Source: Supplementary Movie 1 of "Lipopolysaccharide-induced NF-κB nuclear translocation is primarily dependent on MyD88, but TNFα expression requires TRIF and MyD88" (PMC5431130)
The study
The authors film single living mouse macrophages from immortalised bone-marrow-derived lines (wild type, or lacking the TLR4 adaptor proteins TRIF, MyD88 or both) after adding lipopolysaccharide (LPS), and test what each adaptor does in NF-κB behaviour and in TNFα promoter activity.

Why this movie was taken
It is the wild-type reference for the NF-κB reporter. The cells stably express the NF-κB subunit p65 fused to EGFP (green), so the green signal shows where p65 is in each cell. They also carry a TNFα promoter-driven mCherry reporter, which is not shown in this green-only, single-panel movie. LPS (500 ng/mL in the matching figure) was added immediately before imaging and stays on. Confocal imaging, 40x oil objective with 2x zoom, focal plane 0.96 µm thick, one image every 3 min for about 15 h; the printed clock runs from 0 to 897 min. No scale bar is visible in the frames supplied.

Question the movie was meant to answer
Does the distribution of EGFP-p65 between cytoplasm and nucleus change in wild-type macrophages under continuous LPS, and if so, when, how often, and how alike are the cells?

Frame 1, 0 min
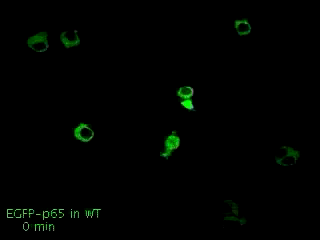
These macrophages are resting at the moment LPS arrives, with most of their p65 still held in the cytoplasm. In six of the nine cells EGFP-p65 forms a ring or crescent around dark, rounded nuclei, which is what is expected when IκB proteins bind p65 dimers, mask their nuclear localisation signals and favour export. The faint right-hand cell holds two such dark areas, so it probably has two nuclei.

From other work, LPS clusters TLR4, which signals through MyD88 at the plasma membrane and TRIF from endosomes. Both branches activate IKK; IκBα is then phosphorylated and degraded, and freed p65 enters the nucleus to drive genes such as TNFα. Because p65 also induces IκBα and A20, the system brakes itself, so nuclear p65 could pulse once, oscillate or persist. With both adaptors intact, these cells set the reference for that behaviour.

The cells already differ. Reporter level varies widely, so each cell is best judged by its own nuclear-to-cytoplasmic ratio. The very bright mass against the central cell's ringed nucleus resembles a neighbour, but the paper's bright-field film of this field appears to show one cell there, so it is probably a thick, p65-rich cytoplasmic lobe. A rounded cell below it shows no dark nucleus; the thin optical section may miss it, or p65 may be in both compartments. I would not call it activated at time zero.

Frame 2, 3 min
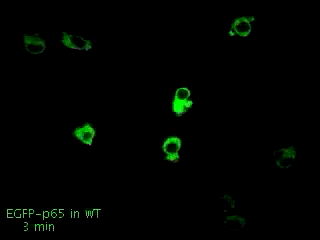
Three minutes into LPS, the macrophages are still retaining p65 in the cytoplasm: EGFP-p65 surrounds dark nuclei in most cells, with no convincing nuclear gain. This is expected, since TLR4 must still assemble its MyD88 complex, activate IKK and have enough IκBα degraded before import outpaces export. In other work nuclear p65 peaks about 10 min after LPS in primary bone-marrow macrophages and about 30 min in the RAW 264.7 line (PMC6418260).

The rounded cell left undecided at time zero now has a clear dark nucleus, so the first section probably missed its nucleus; rapid p65 export is less likely. Conversely, the nucleus of the isolated ring-shaped cell looks smaller and less dark as the cell becomes angular, probably because the thin section now cuts it differently.

Several cells change outline or extend short protrusions, showing active cortical remodelling, though there is no pre-LPS record to tie this to LPS. The central cell's very bright lobe is now continuous with the rim around its nucleus, which supports one cell with a thick cytoplasmic extension.

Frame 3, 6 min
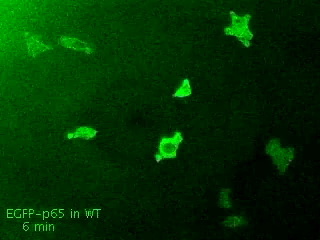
The macrophages have probably not moved p65 into their nuclei yet, even though most dark nuclei have vanished. Every cell changed at once, turning into a flat, angular or star-shaped profile, while haze rose between the cells where there is no p65. That fits the thin section dropping toward the glass, through the adherent base of each cell and beneath its nucleus, so uniform EGFP-p65 here cannot be read as import.

The best evidence is the cell below the centre: its nucleus is still in section and still dimmer than the surrounding cytoplasm, so p65 remains largely excluded. Its reduced contrast could be early entry, but haze and blur would do the same. The right-hand cell of the upper-left pair likewise keeps a dimmer centre.

The pointed corners are probably adhesive, actin-supported extensions at the substrate; how much is new spreading is unclear. The central cell's bright lobe is gone, leaving a small triangular footprint, so the lobe probably sat higher in the cell than this section.

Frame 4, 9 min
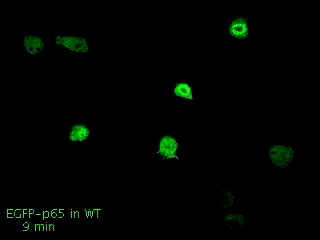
These macrophages have probably begun to import p65. Every cell changed from a pointed to a rounder profile in one step as the haze vanished, so the section has moved up off the adherent base into the cell bodies and this is not collective rounding. Yet the large dark nuclei of 3 min do not come back with the better section.

The upper-right and central cells each show bright EGFP-p65 around a dark core much smaller than the nucleus seen before, as if p65 now fills the nucleus and leaves only a nucleolus. The left-hand cell of the upper-left pair likewise shows two small cores where one large dark nucleus had been, and its right-hand neighbour a faint, narrowed one. The faint right-hand cell has lost both dark nuclei.

The cell below the centre looks nearly uniform. Early import would do this, but so would a section passing above a nucleus, and that doubt applies to any single cell. Nine minutes suits early IκBα loss: in primary macrophages nuclear p65 peaks about 10 min after LPS (PMC6418260). The fine threads at the cell's base are probably filopodia or retraction fibres.

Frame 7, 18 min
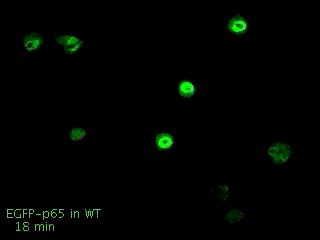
The macrophages are now importing p65: in the upper-right, central and below-centre cells, EGFP-p65 fills a bright, sharply bounded zone inside a dimmer cytoplasmic rim. That zone occupies the nucleus that was dark earlier, and its small persistent core is probably a nucleolus, which p65 largely avoids. There is no nuclear marker, but a nucleus still excluding p65 should not be this small.

The below-centre cell gives the clearest timing. It was nearly uniform at 9 min, showed a brighter zone at 12 and sharpened by 18, as expected once IKK-driven IκBα loss lets import outpace export.

The left-of-centre cell showed the same nuclear pattern at 15 min, then became small and dim throughout; its nucleus probably left the section, rather than exporting p65. The dimmer upper-left pair respond too: from 12 min the left cell has a bright zone holding two nucleolus-like cores exactly where its large dark nucleus lay, and the right cell brightens around one core. The faint right-hand cell is even across both former nuclei, so p65 has at least levelled with its cytoplasm. Only the lower-right pair remain too faint to judge.

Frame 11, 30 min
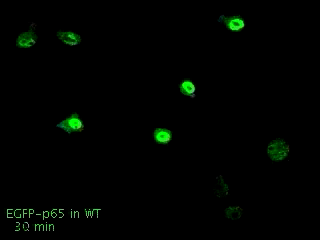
These macrophages are holding p65 in the nucleus. In six cells EGFP-p65 now fills a bright nuclear zone within a dimmer cytoplasm, and in the three brightest responders it stays there through every frame to 30 min. Import is therefore still matching or exceeding export; resynthesised IκBα, if already being made, has not visibly cleared the nucleus.

The left-of-centre cell's nucleus had probably only slipped out of section. Its bright zone returned as a small patch at 21 min, widened by 27 and showed a dark nucleolus-like core at 30, as if the section were cutting progressively deeper into a p65-filled nucleus. Further import may contribute. Meanwhile the cell shifted and grew pointed extensions, so it is actively remodelling.

The upper-left pair, though dimmer, keep the same nuclear pattern: one cell around two nucleolus-like cores, the other around an elongated one. The faint right-hand cell stays even across both of its former dark nuclei, so its p65 has entered without a clear excess. Responses therefore differ in strength more than in kind; the lower-right pair are too faint to judge.

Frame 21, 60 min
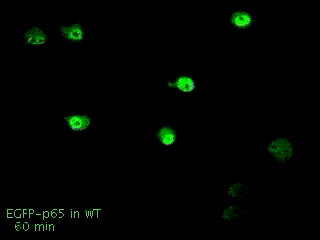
The macrophages keep p65 in their nuclei for most of this half hour, then the brightest begin to let it out. Up to about 51 min, EGFP-p65 fills bright nuclear zones in all six readable responders; the left-of-centre cell dims at 33 and 39 min but is strongly nuclear again by 42–45, too quick for a real export cycle and more like its nucleus slipping out of section. By 60 min the left-of-centre and central nuclei stand out less from their cytoplasm, and the below-centre cell's bright zone has shrunk and softened. The upper-right cell stays clearly nuclear.

This timing suits newly made IκBα entering nuclei and carrying p65 out, but IκBα is not seen here, and shifting section depth could mimic part of the fall.

The upper-left pair hold their p65 firmly. The right cell's zone is sharpest between about 42 and 60 min, a bright ring around one nucleolus-like core, and the left cell stays bright around two. The faint binucleate cell on the right remains evenly filled. Low reporter level therefore does not mean no response; only the lower-right pair are unreadable. Brief protrusions show continued cortical remodelling.

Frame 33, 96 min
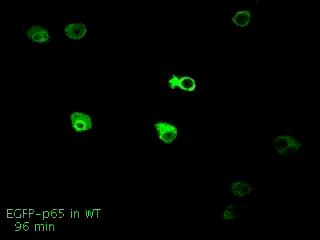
The macrophages are now clearing p65 from their nuclei, each on its own schedule. The central cell switches first: by 66 min EGFP-p65 surrounds a large dark nucleus, which stays dark through 96. The upper-right cell becomes nearly uniform at 72 min and excludes p65 from about 78. The below-centre cell evens out and shows a dimmer nucleus by 84–96 min, with partial clearance. The left-of-centre cell lags, still keeping a bright zone around its nucleolus-like core.

Shifting section depth now looks a poor explanation for the fall: in the central cell the cytoplasm brightens as the nucleus empties, and its exclusion persists across frames. LPS is still present, so this probably reflects negative feedback, with resynthesised IκBα exporting p65 and A20 perhaps restraining IKK; neither is visible here.

The dimmer cells follow. The right-hand cell of the upper-left pair loses its bright zone between 81 and 96 min, while its left neighbour still holds one. The faint right-hand cell clears both nuclei together at 87–96 min, which shows that it is binucleate and had been filled before. Nuclei sharing one cytoplasm switching in step fits a signal set by the whole cell.

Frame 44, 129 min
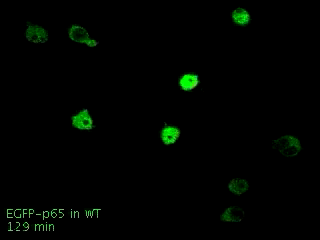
Three macrophages that had emptied their nuclei let p65 back in, starting a second pulse. The upper-right cell goes first and furthest: its dark nucleus fills at 102–111 min, and by 123–129 EGFP-p65 again forms a bright nuclear zone around a nucleolus-like core. The central cell follows, its large dark nucleus giving way by 114–117 to a small core. The below-centre cell excludes p65 most clearly at 102–108, then evens out by about 120. In these last two p65 only levels with the cytoplasm, so re-entry may be partial or just beginning.

Section depth could blur single cells, but the right-hand cell of the upper-left pair and both nuclei of the faint right-hand cell stay dark, arguing against one field-wide focus shift. The left-of-centre cell finally loses its bright nuclear zone by about 114–117, and the left-hand cell of the upper-left pair evens out over 102–120, so both finish the first pulse as others start the second.

With LPS still present, renewed IKK activity probably degrades the resynthesised IκBα. Endosomal TRIF signalling or secreted TNFα might contribute; this movie cannot separate them.

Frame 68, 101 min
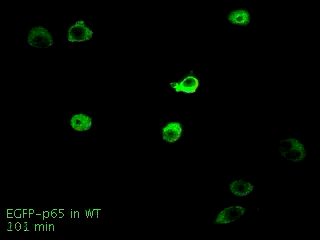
Several macrophages clear p65 from their nuclei again by 201 min, which supports a second pulse. The central cell holds nearly uniform EGFP-p65 around a small nucleolus-like core until about 165 min; its dark area then widens through 177 and becomes a large excluded nucleus by 189, persisting at 201. The below-centre cell stays even until about 165, then shows a distinctly dark nucleus at 180–195, though it looks only partly cleared at 201.

The upper-left pair take part too. The right-hand cell's dark nucleus fills until almost level with its cytoplasm at about 141–168 min, then empties by 183; the left-hand cell brightens around a core at about 141–177 and dims its nucleus by 195–201.

The central cell's two clearings lie roughly two hours apart, consistent with another round of IκBα resynthesis and export under continuous LPS. That remains inferred.

The upper-right cell differs most: its nucleus stays brighter than its cytoplasm from about 126 min to 201, a second pulse longer than the first in this cell. The left-of-centre cell stays mostly even. These differences argue against a shared focus shift.

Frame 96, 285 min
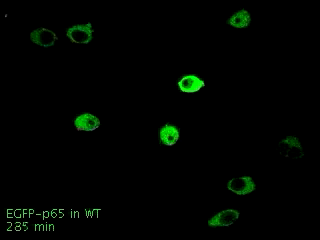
The macrophages are still cycling p65 through their nuclei almost five hours into LPS, each on its own schedule. The central cell excludes EGFP-p65 through 216 min, refills between 228 and 258 until only a nucleolus-like core stays dark, then begins to clear again by 270–285. The below-centre cell runs out of phase: filled at 216–243, dark nucleus at 252–267, nearly even again at 285. Its clearest exclusions (102, 192, about 260 min) lie roughly 70–90 min apart, compatible with repeated IκBα degradation and resynthesis; near-saturated signal in the central cell hides its true pulse height.

Dimmer cells cycle as well. In the upper-left pair, the right-hand nucleus partly fills at about 207–243 min and is dark from 252; the left-hand one is dark at 204–222, nearly even at 231–261 and dark again by 282. The upper cell of the lower-right pair, now readable, excludes p65 at about 228, partly refills near 252 and excludes it again by 282.

The left-of-centre cell dims its nucleus modestly at 228–243, then evens out, and the upper-right cell loses its nuclear excess by about 216. Continuous LPS clearly does not impose one shared rhythm.

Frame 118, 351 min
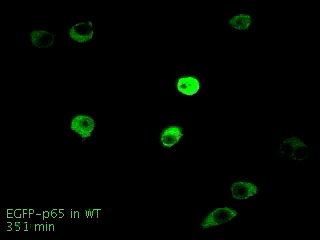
The two brightest macrophages complete further p65 cycles in opposite phase. The central cell excludes EGFP-p65 from its nucleus at 297–318 min, then refills within about 30 min until only two small, nucleolus-like spots stay dark at 351. The below-centre cell stays filled to 306, dims its nucleus by 318 and excludes p65 at 330–339, with perhaps slight re-entry by 351. Opposite changes in the same optical section rule out a shared focus shift.

Each cell seems to keep its own period: the below-centre cell's exclusions still recur every 65–90 min, the central cell's about every 110 min (near 84, 198 and 306). Cell-to-cell differences in IκBα resynthesis, IKK activity or reporter level could set that pace; the movie cannot say which.

The upper cell of the lower-right pair refills partly at 324–354 min, about 80 min after its last refill, so it is cycling weakly too, while its lower neighbour mostly excludes p65. The upper-right cell, still even at 285, now shows a dimmer nucleus in many frames from about 300, and the left-of-centre nucleus darkens slightly. Export is gaining in both. The right-hand cell of the upper-left pair mostly excludes p65.

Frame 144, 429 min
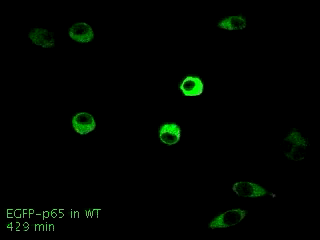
The two brightest macrophages, which had been in opposite phase, now both hold p65 out of their nuclei. The central cell keeps only a small nucleolus-like core dark at 363 min; its dark area widens by 378, becomes a large excluded nucleus by 390 and is still dark at 429. The below-centre cell partly refills by 378, then clears from 390 and has a distinctly dark nucleus by 402–429. Different periods can drift into coincidence like this, so a new shared signal is not needed.

The central cell's latest exclusion begins roughly 90 min after the last, somewhat sooner than before, and has lasted about 40 min. Renewed IκBα probably exports p65, while A20 may delay IKK's recovery. The below-centre cell's refill, clearly below its cytoplasm, was its weakest so far, an early hint of damping.

The left-of-centre and upper-right cells, nearly even two hours ago, now both have dimmer nuclei. Weak pulses go on elsewhere: the right-hand cell of the upper-left pair partly refills at about 369–393 min, its left neighbour near 420–432, and the upper cell of the lower-right pair, dark at about 381, partly refills at 414–426, about 90 min after its last peak.

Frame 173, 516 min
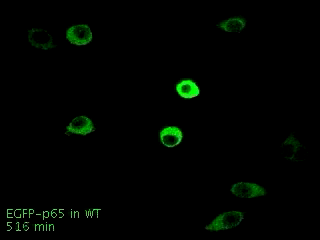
The two brightest macrophages have stopped their large cycles, at least for now, and hold p65 mainly in the cytoplasm. In the below-centre cell the nucleus excludes EGFP-p65 throughout, roughly 115 min since 402, so the refilling expected from its rhythm has not appeared. The central cell's nucleus stays dark from about 390 through 501. From 507 to 516 its dark area is smaller and less deep, which could be weak re-entry or a shallower cut through the nucleus.

This favours damping over a simple drift into coincidence. LPS is still present, so the likely cause is reduced IKK activation, through A20, accumulated IκB or desensitised TLR4 signalling as described in LPS-tolerant macrophages; none is visible here.

Dimmer cells still pulse. The upper cell of the lower-right pair excludes p65 at about 459, then refills to a peak near 504; its refills at about 252, 330, 420 and 504 min recur every 80–90 min, with no clear loss of height yet. The right-hand cell of the upper-left pair also loses its dark nucleus by 459 and stays nearly even to about 507. The left-of-centre and upper-right nuclei are now mostly dark. Damping is therefore not uniform.

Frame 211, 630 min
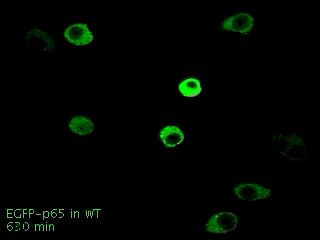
The macrophages are mostly holding p65 in the cytoplasm ten hours into LPS, so the lull now looks like real damping. The below-centre cell excludes EGFP-p65 in every view, making nearly four hours without a visible refill. The central cell's nucleus is still dimmer than its cytoplasm, but from 507 to about 600 min it looks smaller and less dark, then deepens and widens by 606–612. A shallower cut would do this; lasting about 90 min, a weak last entry is also possible.

The upper-right cell keeps the dark nucleus it has had for more than two hours. The upper cell of the lower-right pair excludes p65 at about 537, shows a weaker refill near 597 and is dark again at 630, so it keeps its rhythm while losing height. Its lower neighbour's nucleus is faintly brighter at about 525–600, then clears. The right-hand cell of the upper-left pair shows only a slight rise near 591–600 before excluding p65 by 636. The left-of-centre cell becomes nearly uniform at 630, but it also dims, so entry and a missed nucleus remain equally possible.

With LPS still present, IκB retention and restrained IKK or TLR4 signalling probably outweigh the stimulus; ligand loss or uptake could also contribute, and this movie cannot distinguish them.

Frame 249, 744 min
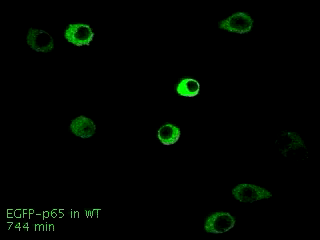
Most of these macrophages keep p65 in the cytoplasm more than twelve hours into LPS, so the damping is deep and lasting. In the central and below-centre cells EGFP-p65 surrounds a sharply dark nucleus in every view; for the below-centre cell that makes about 5.7 hours without a visible refill, several of its former cycles. The upper-right cell, the upper-left pair and the lower cell of the lower-right pair also keep dark nuclei. Ongoing IκB retention with weak IKK activation remains the likely cause.

The upper cell of the lower-right pair has not quite stopped: its nucleus brightens faintly near 681 and 747 min, still about 65–85 min apart but far below its peak near 504. The clock behind the pulses may therefore persist after their height has almost gone.

The left-of-centre cell is dim and nearly even to about 672 min, then a small nucleolus-like core appears from 678. This makes p65 in both compartments somewhat likelier than a missed nucleus, though a nuclear tip could look similar.

The below-centre nucleus shifts around the cell's edge, so the cell is probably rotating or repositioning its nucleus while p65 stays excluded.

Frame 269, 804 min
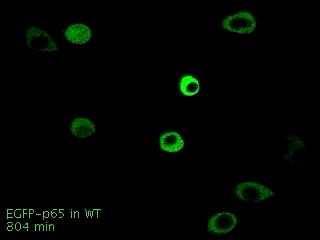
One macrophage, the right-hand cell of the upper-left pair, appears to enter mitosis almost 13 hours into LPS. Its dark nucleus is intact at 759 min, becomes irregular at 762–768, and from 771 EGFP-p65 is nearly even across a smooth, round cell. From about 780 to 800 a faint dark band crosses the middle, as chromosomes gathered in a plate would do by excluding p65; nothing here labels DNA. The spread of p65 is therefore best explained by the nuclear envelope breaking down, not by IKK and renewed import. The paper's bright-field film of the same field shows the cell rounding sharply at 771, and in its film of TRIF-deficient cells a round cell with equally even p65 divides into two. Neighbouring nuclei stay dark, ruling out a field-wide focus shift.

The other cells continue the lull. The central and below-centre cells still exclude p65, the latter now for about 6.7 hours; its smaller dark profile at 804 may be a shallower cut. The upper-right cell and lower-right pair keep dark nuclei, the upper of that pair without a clear new refill. The left-of-centre cell shows a dimmer zone from about 768, suggesting partial nuclear exclusion.

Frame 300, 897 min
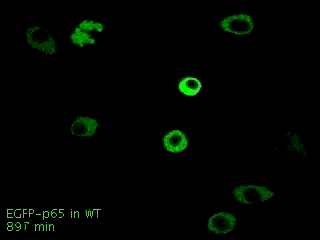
The right-hand macrophage of the upper-left pair seems to be dying after a long, failed mitosis. It stays round with nearly even EGFP-p65 for about 105 min, and a dark band, probably its chromosome plate, shows again at 849–858 and 870–873 min without a cleavage furrow. Its edge roughens at 879, then it breaks into large lobes by 885–897, as a violently contracting cortex does when it blebs; the paper's bright-field film shows the same blebs. Cells held too long in mitosis are known to die there or to exit without dividing (PMC4868679), and the sudden blebbing favours death. Nothing here labels DNA or caspases, and one cell cannot tie this to LPS.

The other readable cells finish with p65 in the cytoplasm. The below-centre cell has gone about eight hours without a secure refill; it looks nearly even for a few minutes at 846–849, too briefly for a p65 pulse and more like its nucleus slipping out of section. The left-of-centre cell joins the rest, its nucleus distinctly darker by 867–897 min. Overall, LPS was followed by strong early entry, then unsynchronised cycles that damped in every readable cell, probably through IκB and A20 feedback.

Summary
In resting macrophages, IκB is known to hold p65 in the cytoplasm; LPS acting through TLR4 and IKK destroys IκBα, and p65 enters the nucleus until the IκBα and A20 it induces restore retention. The movie shows only p65, so these regulators are inferred. At 0 min, six of nine cells excluded EGFP-p65 from dark nuclei. By 9–18 min the upper-right, central, below-centre and left-of-centre cells and the dimmer upper-left pair were filling their nuclei, and the faint binucleate cell on the right became even. Nuclei stayed loaded for most of the first hour and cleared between about 66 and 120 min. From about 102 min, re-entries followed, mostly levelling with the cytoplasm; only the upper-right cell regained a clear, long nuclear excess (about 126–210 min). The central and below-centre cells cycled, out of step, until about 390–402 min. The upper cell of the lower-right pair kept cycling after that, with fading refills to about 747 min. By the end every readable interphase cell held p65 in the cytoplasm, although LPS remained. One cell rounded at 771 min, probably in mitosis, and blebbed apart from about 880.

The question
Yes: p65 distribution changes, first strongly and together, then in repeated weaker cycles. Dark nuclei at 0–3 min are p65-filled by 9–18 min, and the central nucleus is dark again by 66–96. The below-centre cell then excludes p65 every 65–90 min, the central cell every 90–115, and the upper lower-right cell refills about every 83 min (near 252, 330, 420, 504, 597, 681 and 747). The cells agree in the first pulse and differ afterwards: at 201 min (the printed clock is smeared and can be read as 101) the central nucleus is dark while the upper-right one is still p65-rich. Few cells, no nuclear marker, saturation in the central cell and changing section depth limit cycle counts and heights. This movie has no unstimulated control, but in the sampled views of the paper's film of cells lacking both adaptors most nuclei stay dark through the first hours, with no such nuclear filling, which supports a TLR4-driven response.

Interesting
First, the cycles fade at different times: after about 400 min in the two brightest cells, but not until about 750 in a dim one. This could be LPS tolerance, strong IκB/A20 feedback, or loss of active LPS. I am fairly sure of the damping, not its cause. Adding fresh LPS or TNFα at 10 h, with phospho-IKK and IκBα measurements, would separate these.

Second, a dim cell cycles at least as regularly as the brightest ones, so high reporter level is not needed for a rhythm. Its 83 min period is shorter than the 2.2 h median of TNFα-treated fibroblasts with tagged endogenous p65 (PMC2747007). In the companion TNFα-promoter film the two brightest p65 cells also make the most mCherry, so p65 level may set output more than rhythm. Confidence is low with so few cells. Tagging endogenous p65, adding a nuclear marker and relating period and output to p65 level would test it.

Third, the right-hand cell of the upper-left pair rounds, loses its nuclear boundary, shows a plate-like dark band for about 105 min and then blebs without dividing. Death after a stalled mitosis is likely; whether LPS matters is unknown. Its even p65 shows that a dividing cell can mimic NF-κB activation. A DNA label and caspase reporter, imaged with and without LPS, would decide.

